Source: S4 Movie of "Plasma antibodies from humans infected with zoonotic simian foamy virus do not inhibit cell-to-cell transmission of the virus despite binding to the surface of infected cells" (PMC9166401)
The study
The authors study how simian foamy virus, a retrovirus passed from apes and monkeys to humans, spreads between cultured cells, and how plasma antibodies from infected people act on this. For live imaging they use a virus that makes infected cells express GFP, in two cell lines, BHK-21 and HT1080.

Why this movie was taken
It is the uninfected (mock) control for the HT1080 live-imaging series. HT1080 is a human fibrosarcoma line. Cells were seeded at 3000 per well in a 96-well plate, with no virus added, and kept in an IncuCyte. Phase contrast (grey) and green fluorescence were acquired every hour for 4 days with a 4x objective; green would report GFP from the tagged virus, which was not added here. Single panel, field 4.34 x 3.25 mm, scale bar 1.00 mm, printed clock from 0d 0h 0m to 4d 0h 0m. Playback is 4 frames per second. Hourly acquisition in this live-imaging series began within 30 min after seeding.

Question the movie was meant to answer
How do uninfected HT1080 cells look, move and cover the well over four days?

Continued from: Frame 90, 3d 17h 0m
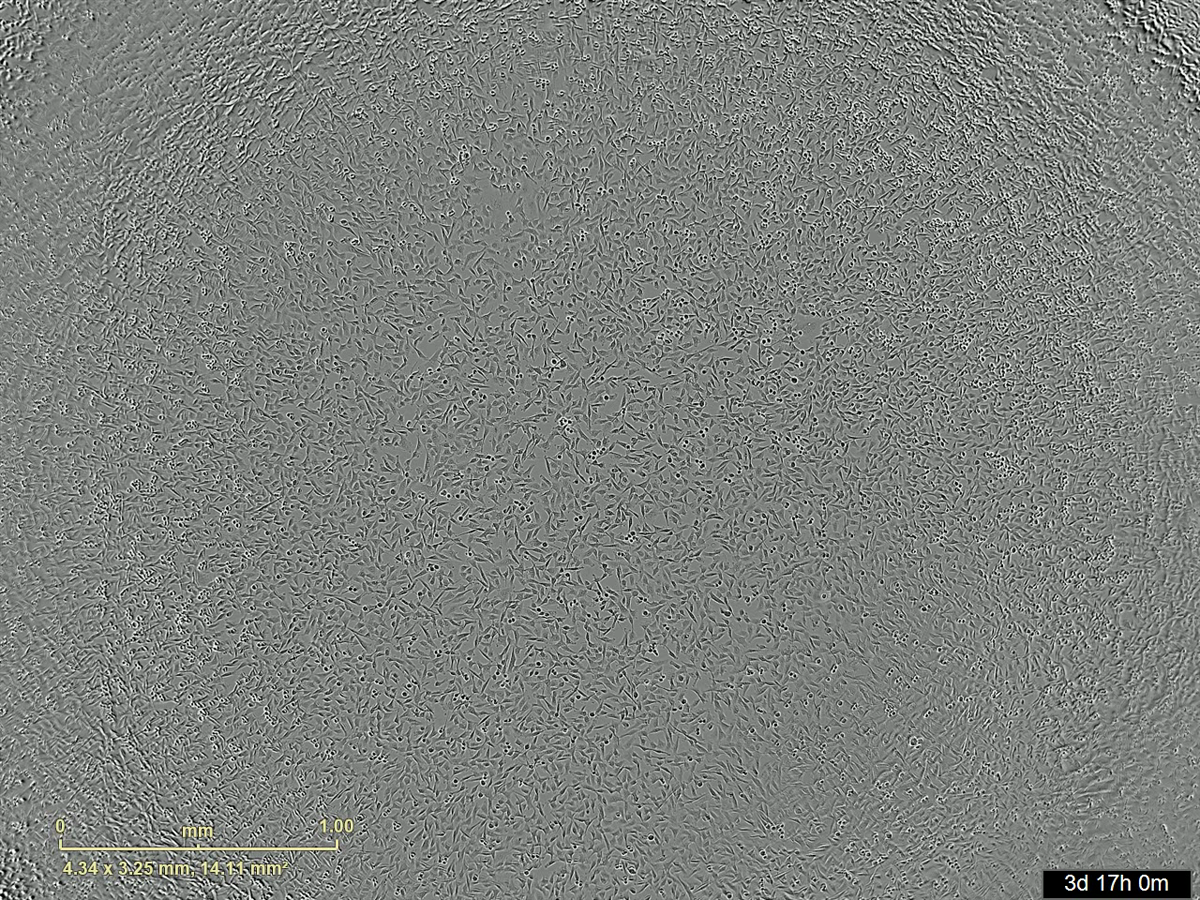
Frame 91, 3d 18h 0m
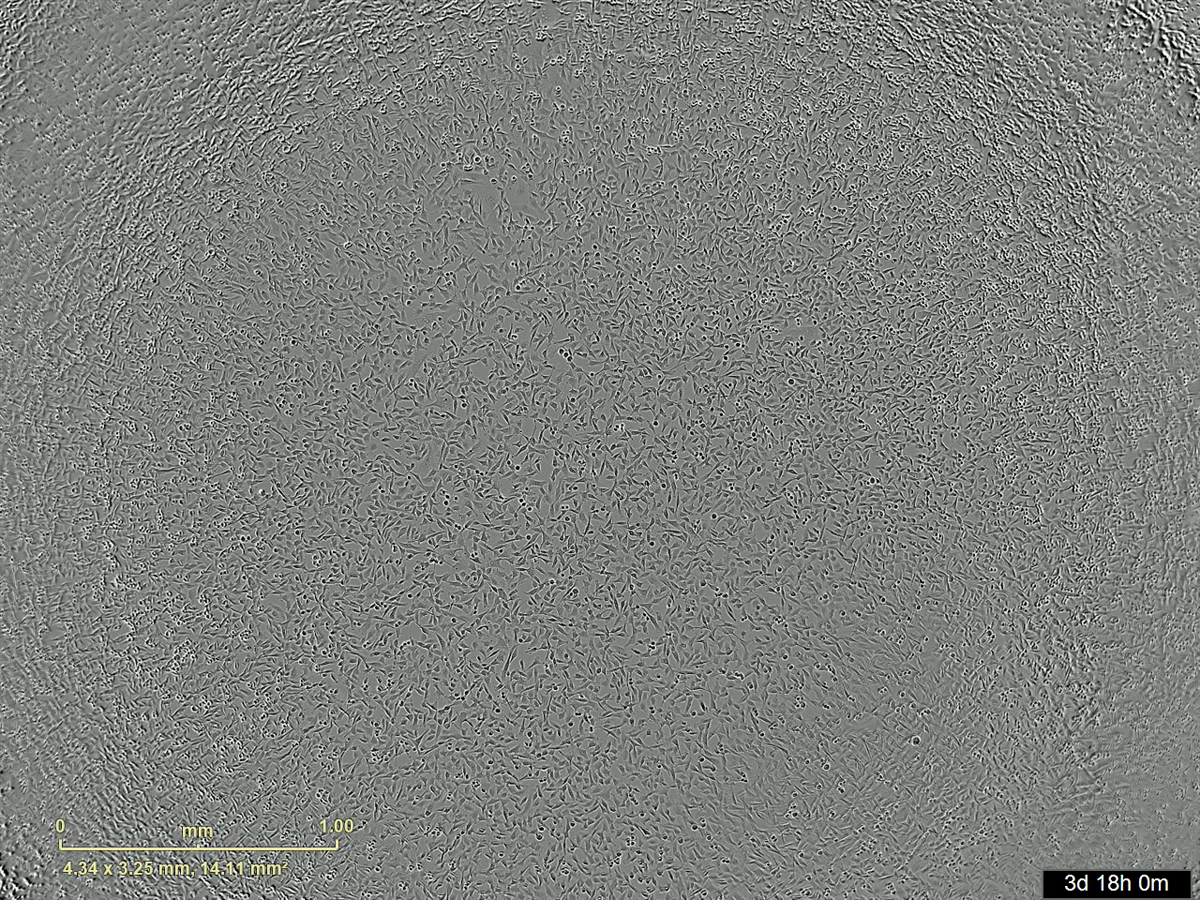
The giant flat cell has probably polarized again. Its smooth, granular territory stays at nearly the same place in the right interior, but has changed from a polygon about 120 µm across to a band roughly 130–140 µm long and half as wide. Length is nearly kept while width falls, which suggests the cell has lost grip along its flanks: myosin tension draws in side protrusions while adhesions at the two ends hold. Neighbours crawling over its thin edges could give the same outline, so a true loss of spread area is unproven.

Around it, HT1080 cells remain crowded but not locked in place. A few small openings are clearer between spindles and rounded clusters lower in this crowd, probably because individual crawling opens gaps as well as closing them. The coarser relief spreading inward from the upper right could be optical, so it is not evidence of new alignment. Density shows no clear change within the hour, and GFP remains absent.

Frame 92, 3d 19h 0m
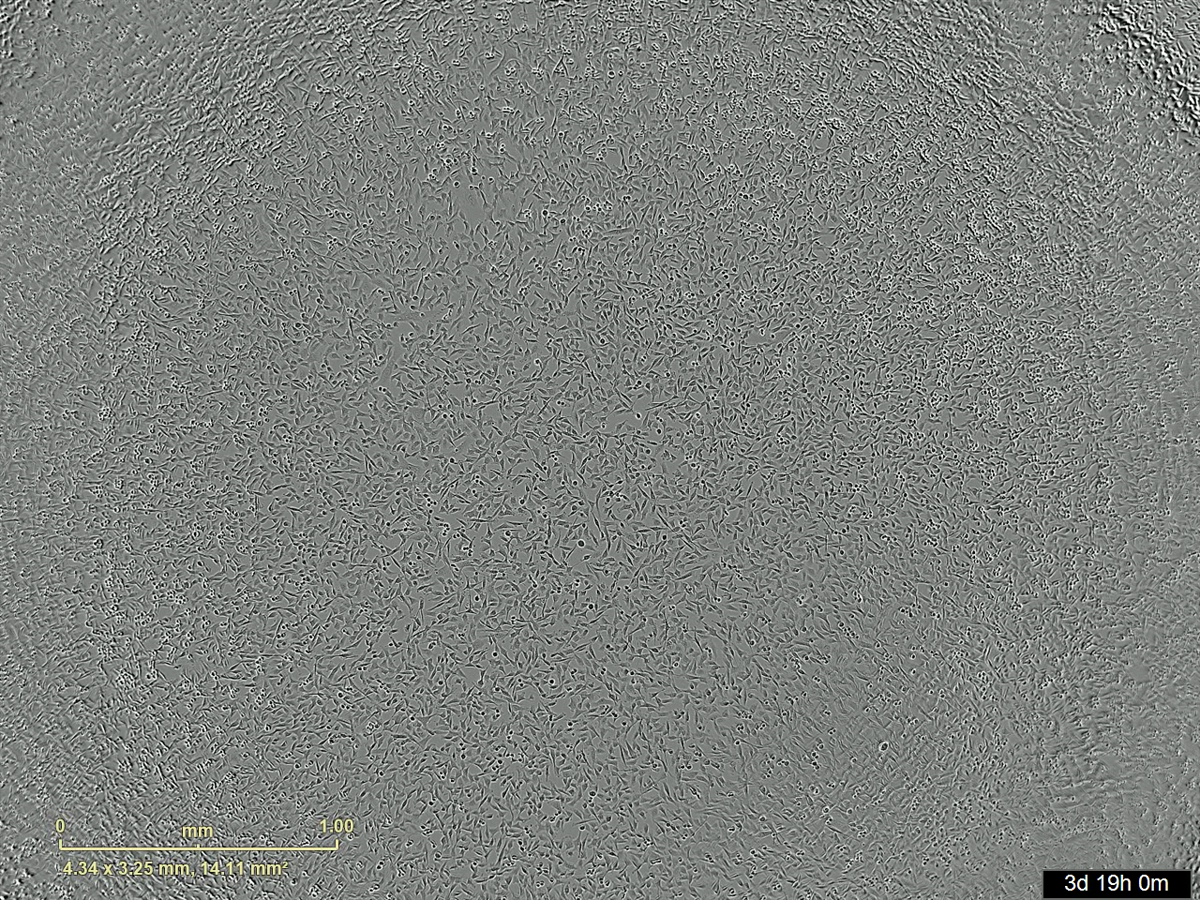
The crowded HT1080 cells appear to be sorting into flattened spindles and knots of compact, rounded cells. Chains and clusters of bright cells with dark centres are plainer through the right-hand crowd, often beside small openings. Asynchronous mitosis should scatter single rounded cells and doublets, so groups of several suggest that many are loosely attached or perched on neighbours. Where cells are packed, they probably have too little free surface to hold a spread shape, and cortical myosin tension rounds them up. Depleted or acidified medium, mitosis or early death could contribute. Phase contrast is strengthening across the whole layer, which would fit cells growing thicker but also makes halos easier to see, and the field has shifted by about 80 µm again.

The giant flat cell is being overrun. At its expected place a smooth patch and a speckled patch lie end to end over roughly 150 µm, with rounded cells and spindles now across the join. That pattern fits neighbours crawling onto a thin, still spread cell better than shrinkage, although the granule that marked it can no longer be picked out and its identity is less secure. Overall density shows no clear change within the hour, and GFP is absent.

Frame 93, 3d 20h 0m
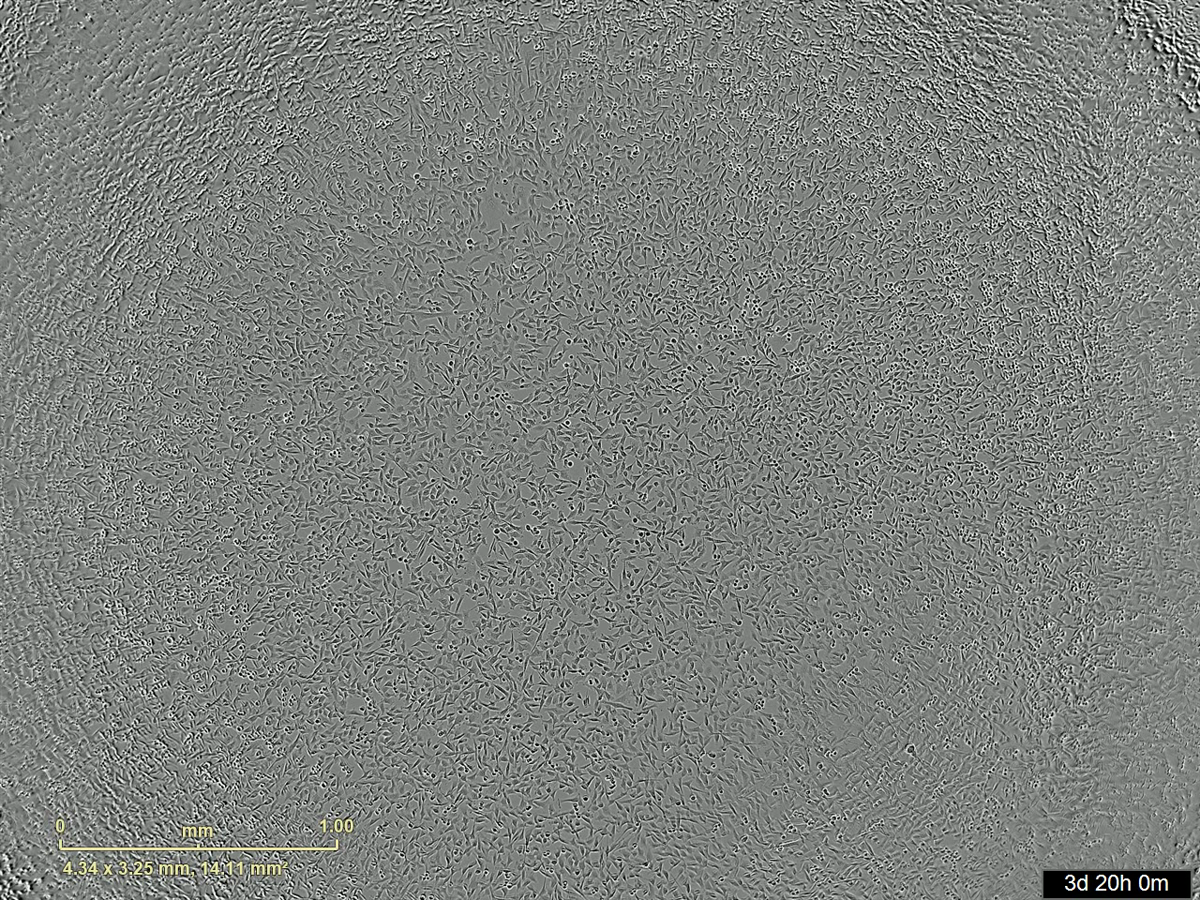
The giant flat cell can no longer be told securely from other smooth areas. After allowing for another field offset of about 80 µm, a smooth, angular patch roughly 75–100 µm across lies at the place of its smooth end, bordered by compact rounded cells, with other pale areas close by. The patch lacks the speckled region and bright granule that identified the cell, so it may be the exposed part of that cell under its neighbours or a bare opening, and renewed spreading cannot be claimed. Nothing shows that the cell died or detached.

Around it, HT1080 spindles and rounded groups rearrange, with small openings beside some clusters. Groups of rounded cells remain common, which still suggests crowded, weakly spread cells as well as mitoses, but few clusters can be matched from hour to hour. Coarse relief has again spread inward from the upper right with the offset, so it is probably optical rather than new alignment.

In the upper interior, a smooth territory of roughly 150 µm with a speckled oval inside has kept nearly the same place since about 3d 13h, while its outline changed. It is probably another giant flat cell, with the oval marking a nucleus. Density shows no clear change within the hour, and GFP remains absent.

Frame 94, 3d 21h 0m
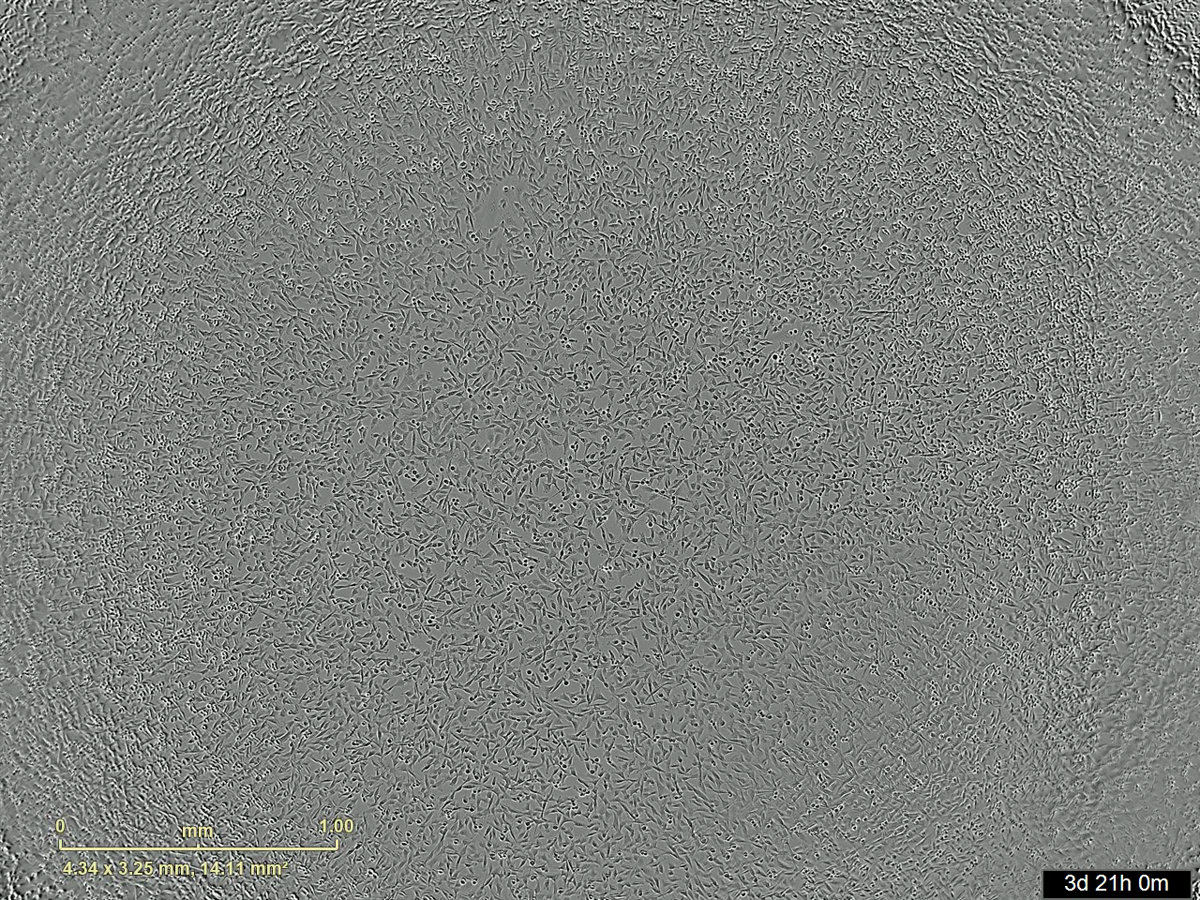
The crowded HT1080 cells keep rearranging individually without a visible net gain in cover, as expected over one hour. Flattened spindles still sit beside knots of bright, rounded cells in the right-hand crowd, and few knots can be matched, so cells probably keep shifting between gripping the plate and rounding up, with some mitosis or early death mixed in.

The giant flat cell of the right interior is again only probable. A smooth band of roughly 130 µm lies at its expected place with a pair of rounded cells on top, but no granule or clear speckled region identifies it. The cell is likely still there beneath its neighbours, although a bare opening would look similar.

The territory about 150 µm across in the upper interior is easier to read. It keeps its speckled oval from one hour to the next, in nearly the same place, and rounded and compact cells now rest along and over its edge. Internal texture that persists is what a nucleus in a very thin, spread cell would give, whereas truly bare gaps here look uniformly smooth. A second speckled area beside the first suggests two nuclei or two neighbouring flat cells. Very large flat cells are therefore not unique to one place. GFP remains absent.

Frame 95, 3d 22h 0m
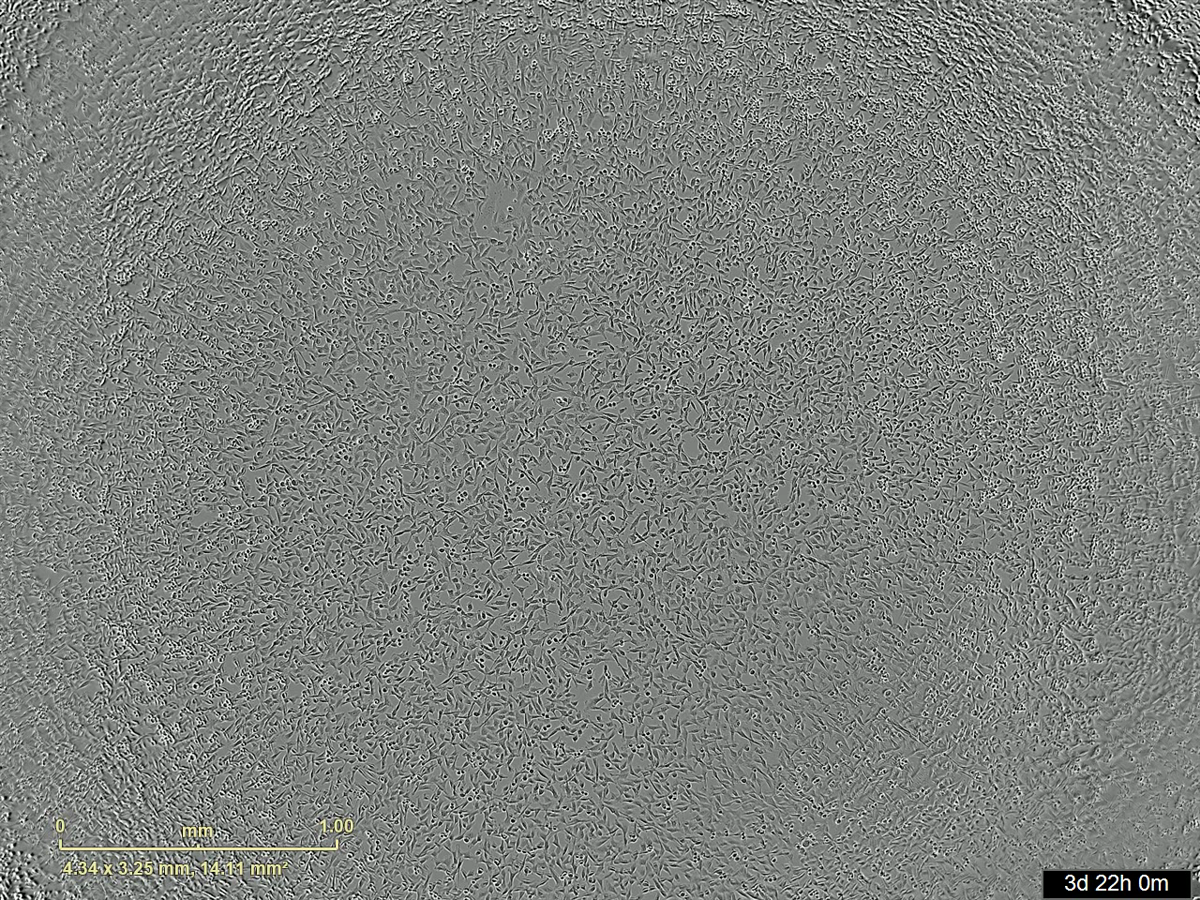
The HT1080 cells are still exchanging places within a crowded layer, with no clear net gain in cover over an hour. In the right-hand crowd, bright, rounded cells form several tight knots and short chains, some over 100 µm long, beside flattened spindles and small openings. Groups this large again fit weakly attached or overlapping cells better than single mitoses. Adhesion has probably lost ground to cortical tension where free surface is scarce, although few knots can be matched to the previous hour and early death remains possible.

In the less crowded upper interior, the thin, spread territory about 150 µm across persists with a more irregular outline and faint internal streaks, and the rounded cells along it are arranged differently. Its speckled oval, some 35–50 µm long, stays close to where it was an hour ago. A persistent nucleus-like body favours a giant flat cell being crawled over by its neighbours, rather than a bare gap being invaded; whether it holds one nucleus or more is not resolved. GFP remains absent, so neither the clusters nor such giant flat forms require added virus.

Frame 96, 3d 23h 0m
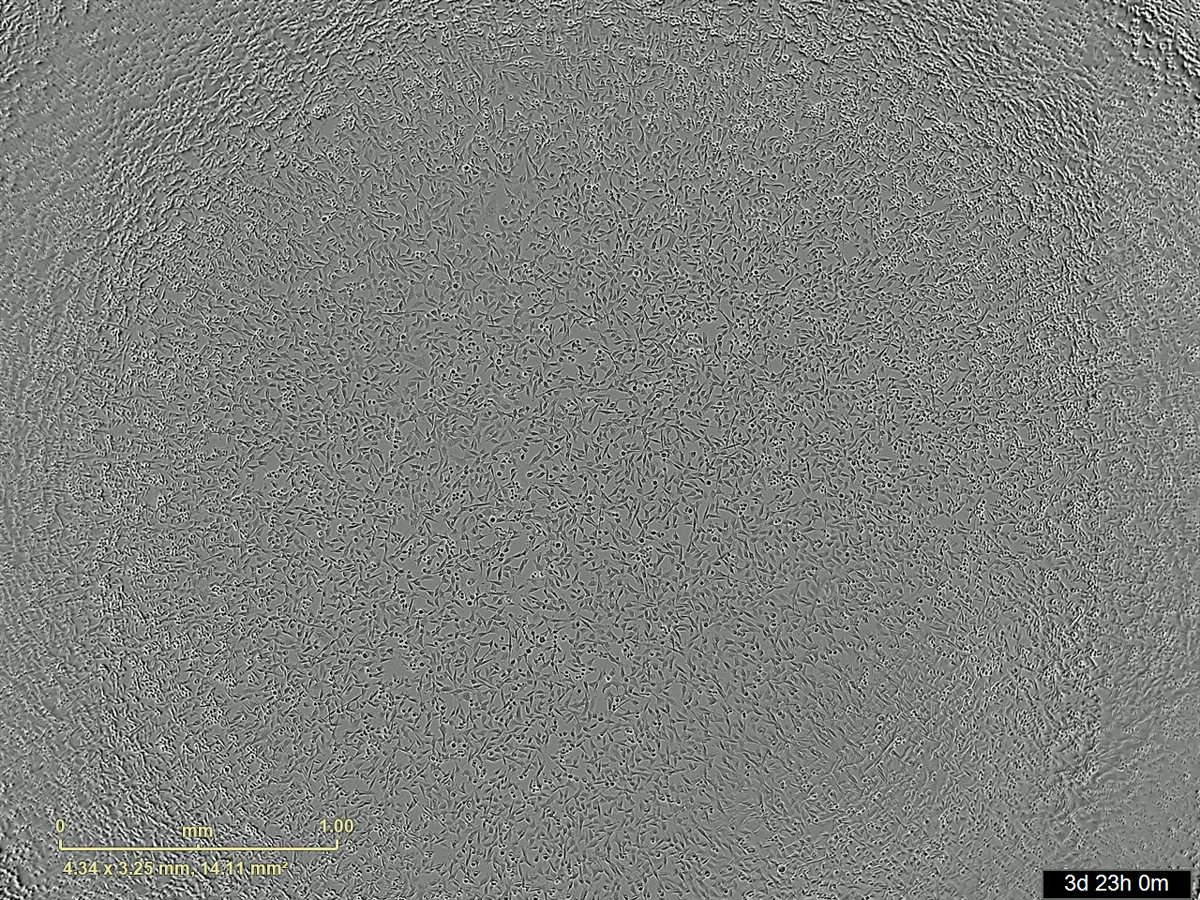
The HT1080 cells keep rearranging within a crowded but still incomplete layer, with no clear gain in cover this hour. Flattened spindles and tight knots of bright, rounded cells still coexist in the right-hand crowd, but few knots or openings match those of an hour ago. This fits individual cells repeatedly losing and regaining integrin grip while neighbours compete for space, with some mitosis or early death mixed in. The stronger oblique relief near the upper right well edge is probably optical, not new alignment.

Hourly comparisons hide a slow rise. Since 3d 12h the central count has grown by roughly 30%, while the right-hand crowd has changed by only a few percent. Proliferation therefore probably continues where there was still room and slows where cells were already packed, through crowding or depleted medium, although overlapping cells are undercounted in the crowd.

The giant flat territory in the upper interior is less sharply bounded, with compact cells encroaching on it. Two speckled areas are visible within it, as two nuclei or two adjoining flat cells would give, so it is being covered rather than being a gap. GFP remains absent, so rounded clusters and uneven packing still belong to the uninfected baseline.

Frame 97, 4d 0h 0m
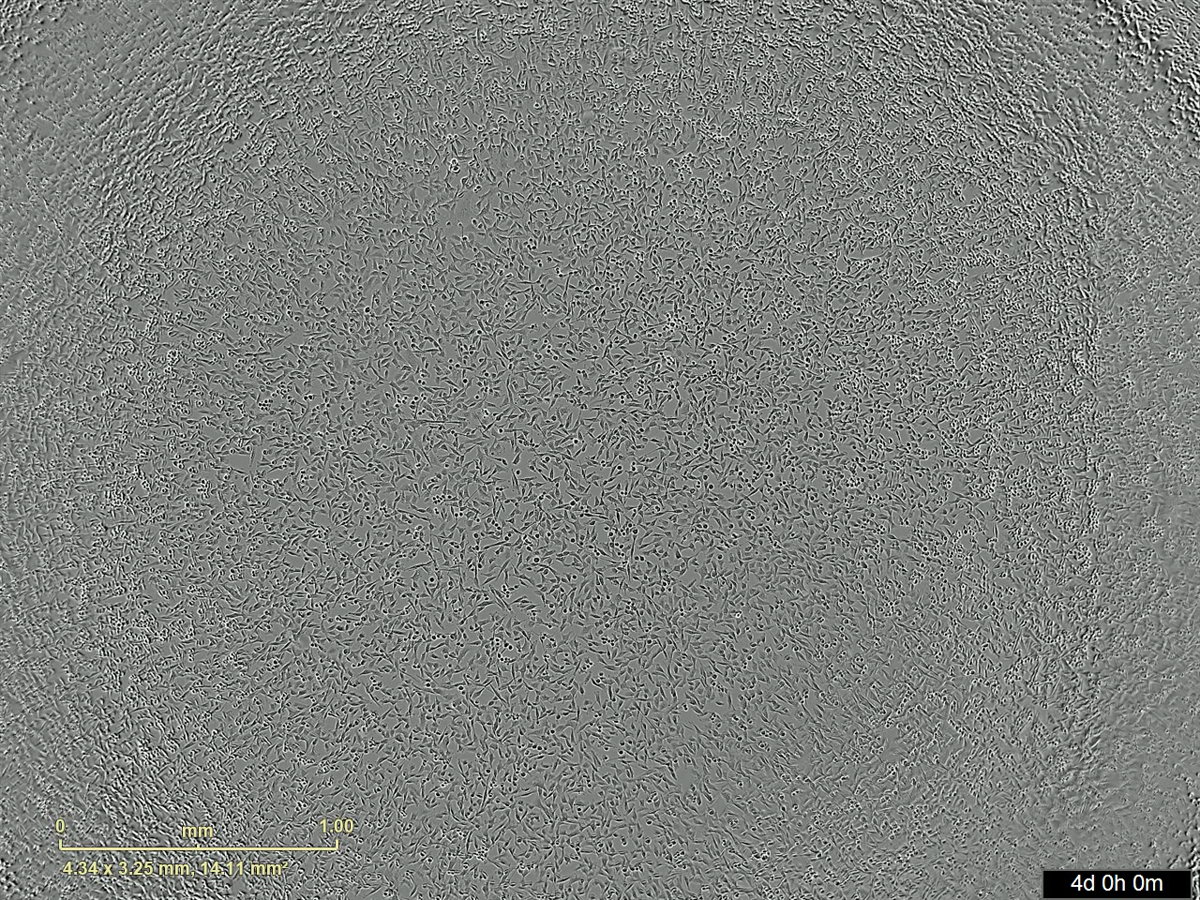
The HT1080 cells end the four days as a crowded layer of individually moving cells, with no visible net gain in cover over the last hour and only narrow openings left. The field shifts by about 80 µm once more, so apparent common motion is not migration. In the right-hand crowd, knots of bright, rounded cells look plainer. Halos have been brightening across the layer since about 3d 12h, in the centre as well, which would fit cells becoming thicker and rounder as free surface runs out, but the general rise in contrast makes rounded cells hard to count. Cortical tension is probably winning over integrin grip, with mitosis, medium depletion or early death as possible contributors. Few knots can be matched across the hour, so lasting detachment is unproven.

The giant flat cell in the upper interior is still there with its speckled, nucleus-like oval, now smaller in outline as neighbours close over it. The one in the right interior cannot be identified securely.

Over the whole series, cells attached, polarized, multiplied with a doubling time near 16 h for at least two days, and filled the margins before the centre, without evident GFP. Rounding, clusters, giant flat cells and local gaps therefore cannot by themselves indicate infection; in infected wells, GFP or a clear excess over this baseline would be needed.

